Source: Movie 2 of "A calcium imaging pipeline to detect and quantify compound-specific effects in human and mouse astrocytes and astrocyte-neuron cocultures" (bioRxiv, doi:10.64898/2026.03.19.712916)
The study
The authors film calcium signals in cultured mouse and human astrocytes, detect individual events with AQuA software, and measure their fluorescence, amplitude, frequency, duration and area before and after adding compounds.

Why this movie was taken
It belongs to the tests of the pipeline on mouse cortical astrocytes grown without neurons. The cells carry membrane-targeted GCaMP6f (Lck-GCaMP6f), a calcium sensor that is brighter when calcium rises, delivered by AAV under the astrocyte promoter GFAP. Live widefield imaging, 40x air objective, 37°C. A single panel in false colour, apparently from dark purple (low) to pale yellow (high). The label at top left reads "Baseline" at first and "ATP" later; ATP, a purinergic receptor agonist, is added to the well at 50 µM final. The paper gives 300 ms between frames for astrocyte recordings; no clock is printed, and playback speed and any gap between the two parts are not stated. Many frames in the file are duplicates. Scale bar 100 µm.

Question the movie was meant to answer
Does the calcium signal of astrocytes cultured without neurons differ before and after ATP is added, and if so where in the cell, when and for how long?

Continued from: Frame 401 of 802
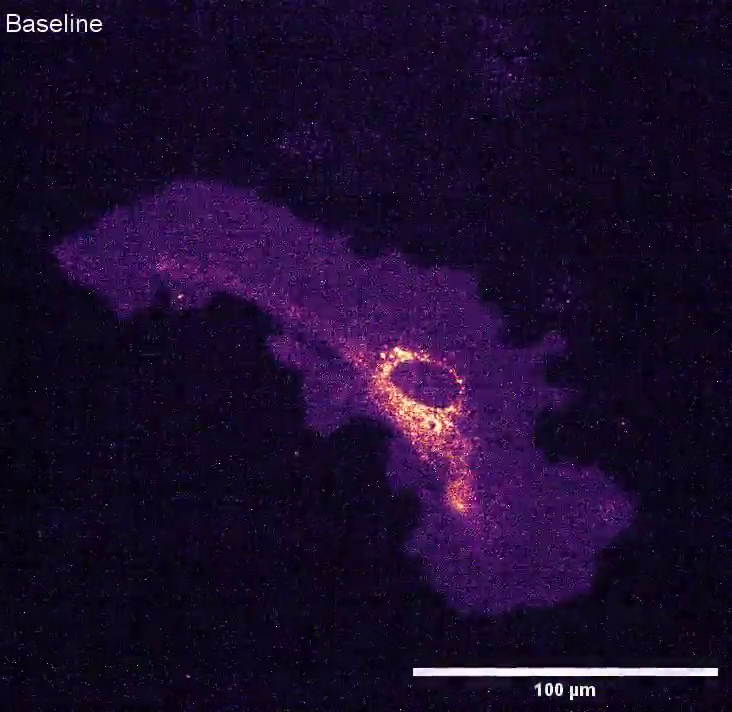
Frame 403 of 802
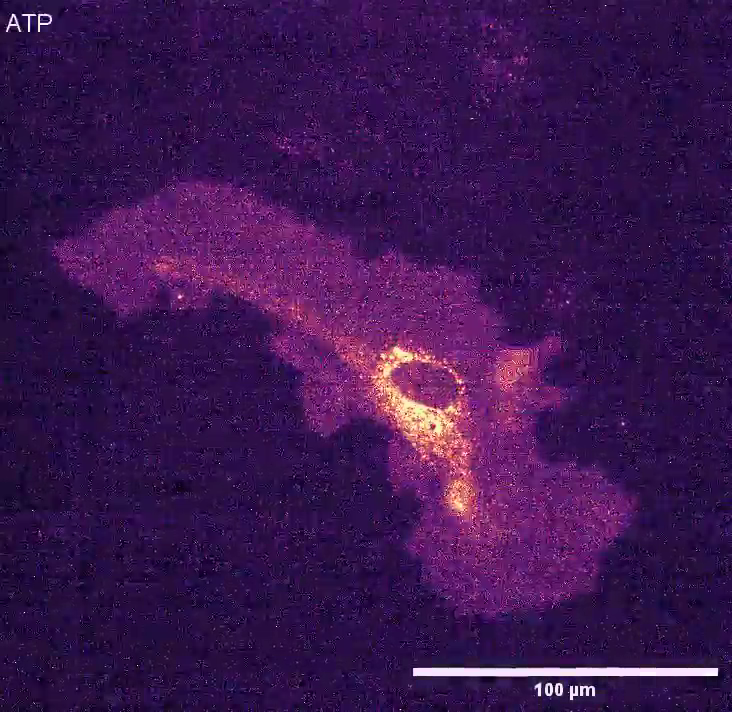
The astrocyte is now in the ATP part of the recording, but it shows no clear cell-wide calcium wave yet. The lamellae and perinuclear region look brighter than at baseline, but so does the cell-free background. Most of that rise is therefore probably a changed display range, illumination or medium fluorescence, although a modest overall calcium rise cannot be excluded.

One local event does stand out above this shift: calcium is raised in a patch about 15 µm across on the convex flank, roughly 20 µm from the nuclear edge, with weaker signal extending along the flank toward the lamella beyond the spot. This flank also fired without ATP, so the event could be spontaneous. Alternatively, P2Y receptors may be making IP3 across the cell, with this easily triggered site releasing ER calcium first; P2X entry could contribute.

The unstated gap between recordings may hide an earlier response, and one view cannot show where this event began or whether it will spread.

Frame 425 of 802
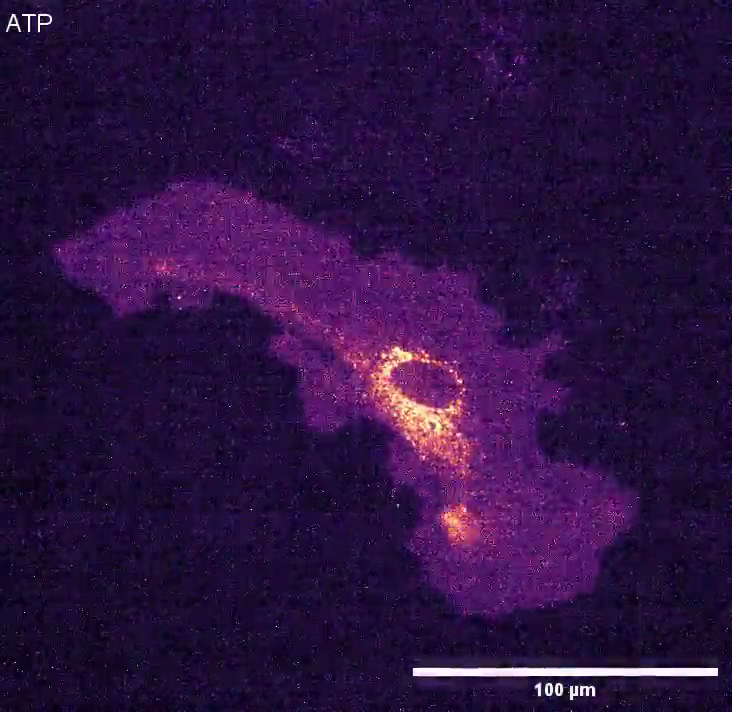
The astrocyte first strengthens its flank calcium event, which fills the convex-flank sheet to about 35 µm, then ends it. Faint signal next to the sheet fades at once, and no cell-wide ATP wave appears. The lamellae then dim together with the cell-free background, and both recover slightly just before the current frame, supporting changes in illumination, display or medium fluorescence rather than a calcium plateau.

Most striking, the bright spot stays put through these frames, then in a single step its old position becomes nearly dark and a compact patch about 12 µm across sits about 8 µm farther into the lamella, while the nucleus has not moved. A calcium rise alone could add the patch but should not erase accumulated sensor. The sensor-rich organelles have therefore probably moved outward, perhaps along microtubules or as the cell was disturbed. So abrupt a jump, with a slight reshaping of the concave lamella margin, suggests missing time exactly here, possibly around ATP addition; if so, the flank event came before ATP. A local calcium event may be superimposed on the relocated spot; if so, it should fade while the organelles remain. An early ATP response could also lie in that unseen time.

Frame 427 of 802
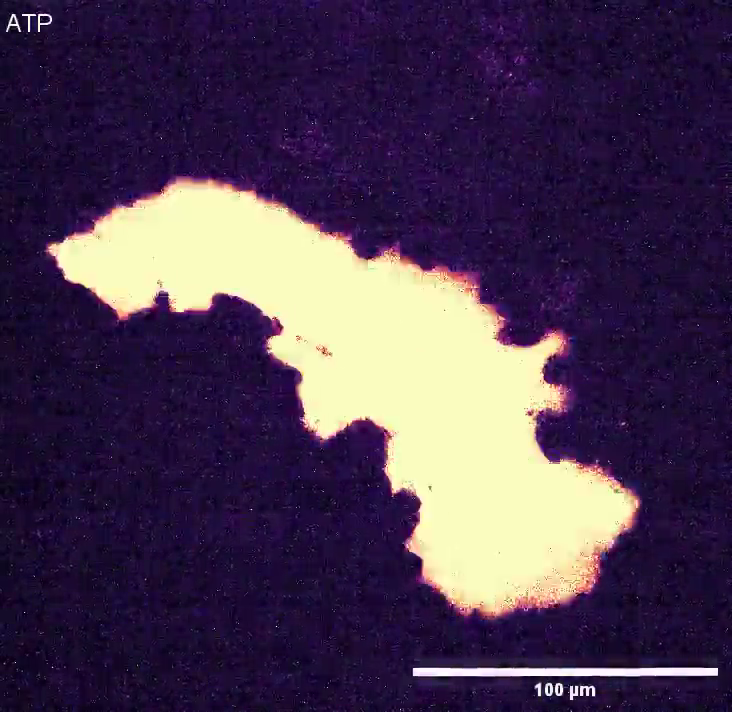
The astrocyte now gives its main ATP response: calcium rises through both lamellae, the flank sheets and the cell body within one sampled step. The cell-free background stays dark, so this is not an illumination or display shift. Every territory that fired separately at baseline is recruited together, as expected if ATP activates P2Y receptors over the whole surface. IP3 would then rise everywhere and open ER channels without needing a relay from one hotspot; P2X entry may add to it.

Signal is slightly weaker along the far margin of the lamella beyond the spot and parts of the convex edge. Calcium may reach these places last, or the sheet may simply be thinner there. Display saturation hides the peak, any internal wave and the relocated spot. Signal over the nucleus probably comes from membrane above and below it, so nuclear calcium remains unknown.

The response begins from rest, so the frame 403 flank event was probably spontaneous, and an earlier missed ATP response now seems less likely.

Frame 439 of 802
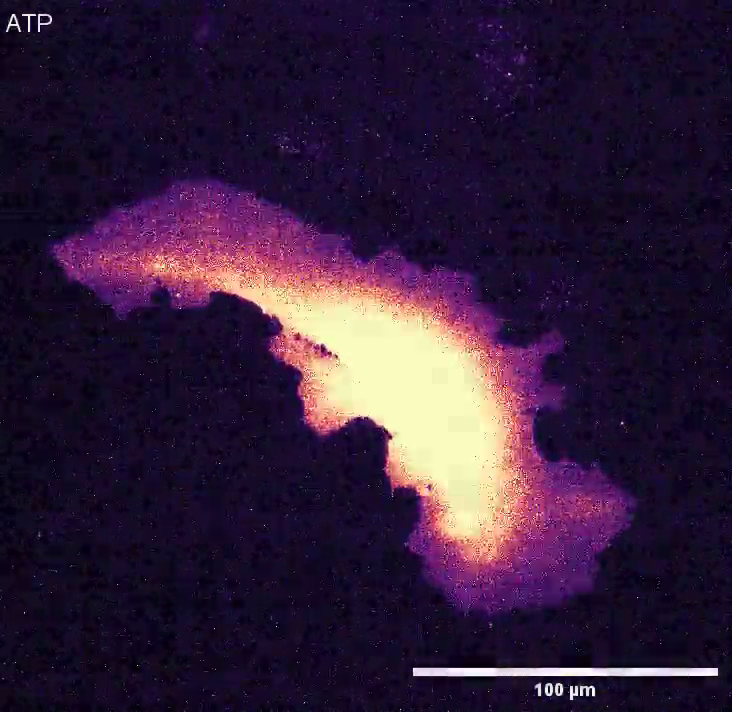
The astrocyte is clearing its ATP response from the edges inward. The lamellae lose most of their signal within the first few sampled steps, then fade slowly, while the cell body and adjoining cytoplasm stay bright over about 100 µm. The flank sheet beside the nucleus starts to dim only later.

Thin sheets expose much pump-bearing membrane to little cytosol, so export probably clears them fastest. Around the nucleus, denser ER and continuing IP3-driven release could prolong the rise. However, thicker cytoplasm and more sensor would also look brighter for longer, and saturation hides any early decline there. The bright region therefore shrinks without showing a travelling peak, unlike the baseline waves, and need not mean calcium flows inward.

Lingering signal along the concave margin, ending near the old organelle streak, fits ER-rich cytoplasm or extra sensor. The weak edges at frame 427 were also among the first to dim, so early clearance or thinness explains them better than late arrival.

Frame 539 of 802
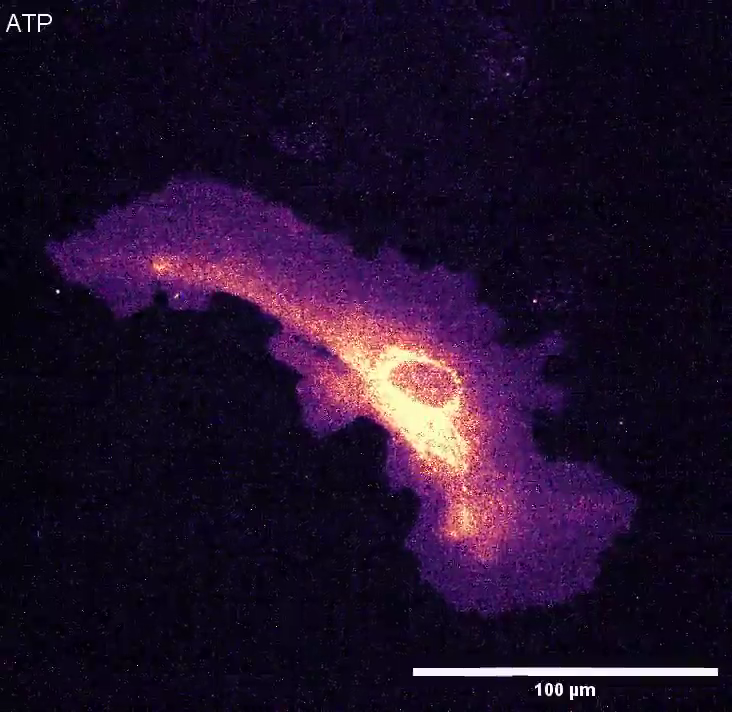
The astrocyte brings most of its ATP response down quickly, then settles into a slow tail without firing again. By the first later sample, the broad rise over the cell body has shrunk to the perinuclear cytoplasm, and the nucleus reappears as a dimmer oval as signal from the membrane above and below it falls. After that, the lamellae and cytoplasm change little, fading only slightly.

The fast phase probably reflects pumps and exchangers overtaking a falling ER release. The tail may combine residual IP3, store-operated entry and accumulated sensor; bleaching could add to its fading, and saturation around the nucleus hides how much calcium remains there.

The relocated spot and the organelle streak's end outlast the response, supporting sensor-rich organelles, although the spot's gradual dimming suggests some calcium signal on top. No local event appears in the samples. P2Y desensitisation, ATP breakdown or incompletely refilled ER could explain this quiet, but baseline pauses were also common.

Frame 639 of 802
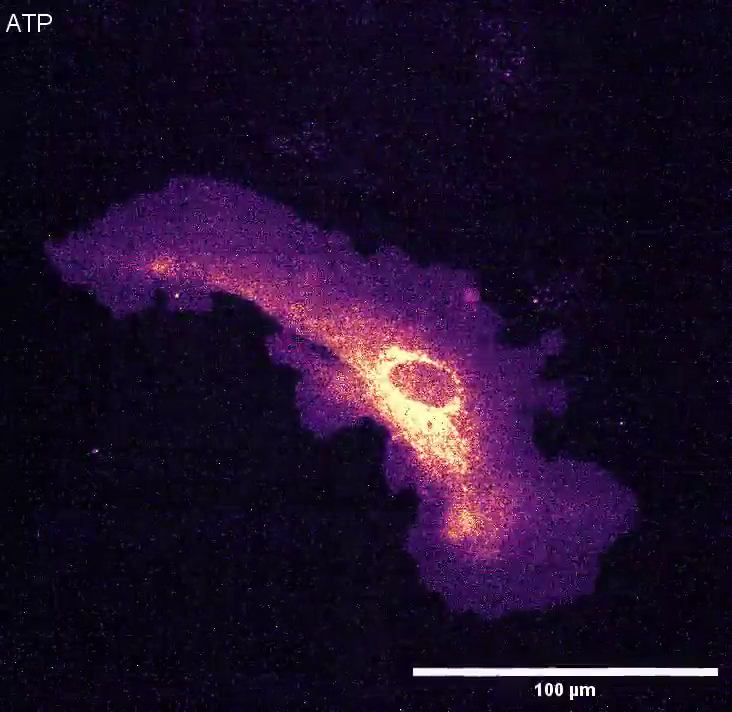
The astrocyte continues its slow recovery without firing another wave, although ATP was not reported to be washed out. The perinuclear cytoplasm drops far enough below saturation to show granular texture, while the axial streak and relocated spot also dim slightly. Residual store-operated entry winding down, continued extrusion and bleaching could all contribute; their even, gradual course cannot separate them.

One new feature appears late: a spot about 5 µm wide at the convex margin, some 25 µm from the nucleus, which brightens abruptly, then fades and returns several times at the same place without spreading. Such flicker fits brief local calcium entry or release at one membrane site, although compression exaggerates weak flicker. A small membrane ruffle remains possible, since Lck-GCaMP6f brightens wherever membrane folds or stacks. A fainter patch in the neighbouring lamella creeps roughly 20 µm inward from the same margin and then fades, far slower than the baseline waves, which suits membrane carried inward by actin flow better than a calcium wave.

The familiar firing territories stay silent, so P2Y desensitisation or depleted stores remain plausible.

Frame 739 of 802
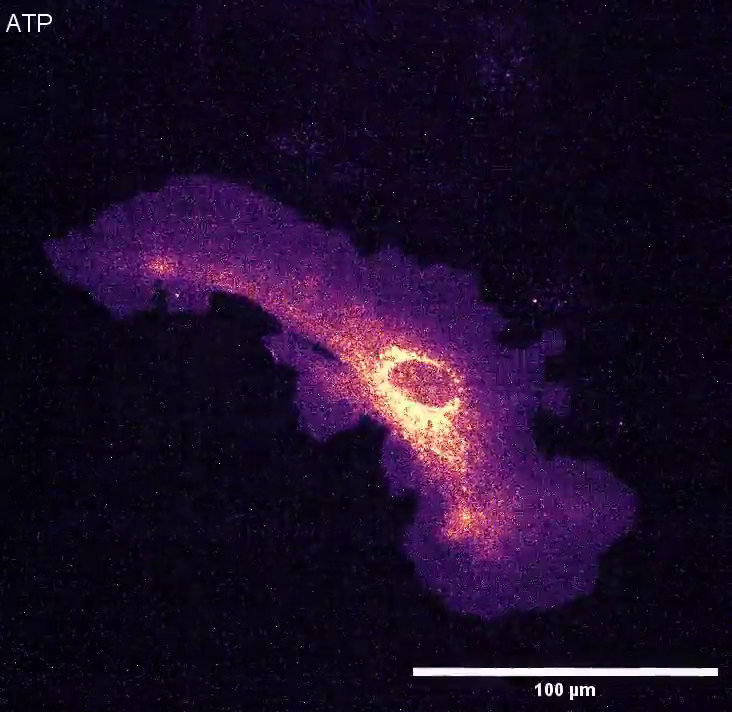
The astrocyte continues its slow decline without any new wave, so the single cell-wide ATP response still has no visible repeat. Perinuclear cytoplasm and the relocated spot dim a little more, evenly and without a moving front. Slow calcium extrusion, fading store-operated entry or bleaching would all fit. The granular part of this signal is probably membrane-held sensor, but the haze over the nucleus and along the axis is still well above its level before ATP, so some calcium may remain raised there.

The small convex-margin spot is not finished: it vanishes, returns for a few steps, stays dark for a long stretch, then flashes once more at the same place and fades. Return after long silence favours a repeatedly active calcium site in the membrane over one collapsing ruffle or a macropinosome moving inward, though repeated ruffling is not excluded. The faint patch in the neighbouring lamella has gone, so actin-driven flow stays unproven.

The baseline firing territories remain quiet. With ATP apparently not washed out, P2Y desensitisation or incompletely refilled ER still fits, but ATP breakdown or an ordinary pause does too.

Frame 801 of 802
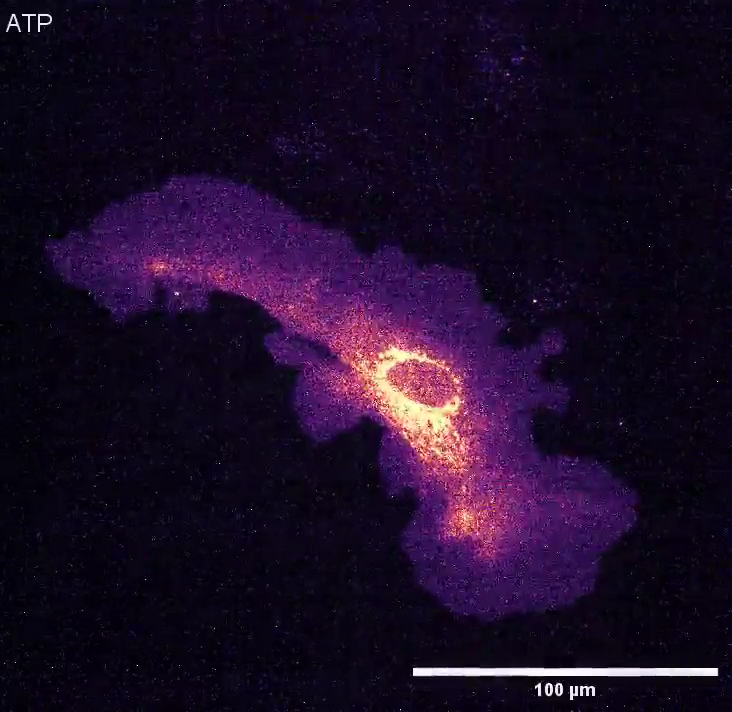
The astrocyte ends the recording quiet, with no new wave and only a slight further loss of perinuclear and axial signal. The decline has nearly levelled off, but not at the old level: above background, signal over the nucleus and along the axis is about twice what it was just before the response, while the lamella tip is nearly back. The relocated spot looks about as bright as before, as expected of accumulated sensor. Calcium near the cell body may therefore remain modestly raised. In human astrocytes, the sustained phase of the ATP response needs calcium entry through a store-operated route [PMC5601250], which would fit; a focus change or redistributed sensor could also contribute.

In this one cell, ATP changes the pattern of signalling: at baseline, separate territories fire repeatedly and send local waves that sometimes meet; after ATP, they rise together once, the thin lamellae clear first and the cell body last. That fits P2Y-driven IP3 production across the cell. The long silence since then suggests desensitised receptors or incompletely refilled ER, but the sensor cannot choose between them. Without a clock, and with saturation near the nucleus, the response's true duration and peak remain unknown.

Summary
This astrocyte keeps resting calcium low and raises it in brief, local events without neurons, probably through IP3-gated ER release, with membrane entry possible. No clock is shown, so times are file frames. At baseline (1–401), the two lamellae and the flank sheets fire repeatedly, with quiet pauses. The tip territory of one lamella launches five rises (about frames 39, 137, 199, 273, 347); four travel well inward while the tip recovers, two as far as the nuclear border (frames 149–151 and 281–283), and one soon fails (199–205). The opposite lamella also fires five times, mostly from its interior. Convex-flank events often leave a weak wave along the convex margin (frames 147, 219–221, 279, 357–365), which twice meets the tip wave beside the nucleus.

The ATP-labelled part opens with another local flank event (frames 403–405), which ends. Calcium then rises in all territories within one step (frame 427), fitting P2Y receptors making IP3 across the cell, perhaps with P2X entry. The lamellae clear first and the cell body last (frame 439), followed by a slow tail. No second wave is seen through frame 801; only a tiny site at the convex margin flickers (frames 619–663 and 707). Receptor desensitisation, partly empty stores, ATP breakdown or an ordinary pause could explain this.

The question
Partly answered. The signal clearly differs: transient local events and waves before ATP (frames 19, 71, 149, 201, 213, 281, 289, 359) become one cell-wide rise afterward (frame 427). Where is clear: both lamellae, flank sheets and cell body, with perinuclear signal lasting longest (frames 439–539). When is between frames 425 and 427. In the paper's coculture ATP movie the main rise starts at about the same point after the label changes, so ATP was probably added at a set moment just before, and the frame 403 flank event was probably spontaneous; neither movie prints the addition. Duration in seconds cannot be given, because duplicated frames and unstated playback break the time base. Saturation hides the peak and any internal wave. One cell without a vehicle control cannot fully separate ATP from the disturbance of adding it.

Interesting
1. The territories are coupled. Flank events send weak waves along the convex margin, and these merge with tip waves beside the nucleus before both fade (frames 147–151 and 279–283). Mutual stopping by refractory IP3 receptors is likely but not shown. The path is well supported, the mechanism uncertain. Test with faster imaging, IP3-receptor block, calcium-free medium and ER labelling.

2. At the end, signal over the nucleus and along the perinuclear axis is about twice its level before the response, above background, while the lamella tip is nearly back. Calcium may remain raised near ER-rich cytoplasm, perhaps through store-operated entry, which sustains ATP responses in human astrocytes [PMC5601250]. Confidence is moderate for the raised signal and low for its cause, since focus or redistributed sensor could contribute. Test with a ratiometric sensor, apyrase and an Orai blocker.

3. The spot beyond the nucleus jumps about 8 µm outward in one step (frames 423–425), just before the large rise. Sensor-rich organelles may have been transported, or reshaped during unseen time around ATP addition. The displacement is fairly certain, its link to ATP weak. Test with Golgi and endosome markers, continuous imaging, vehicle addition and nocodazole.

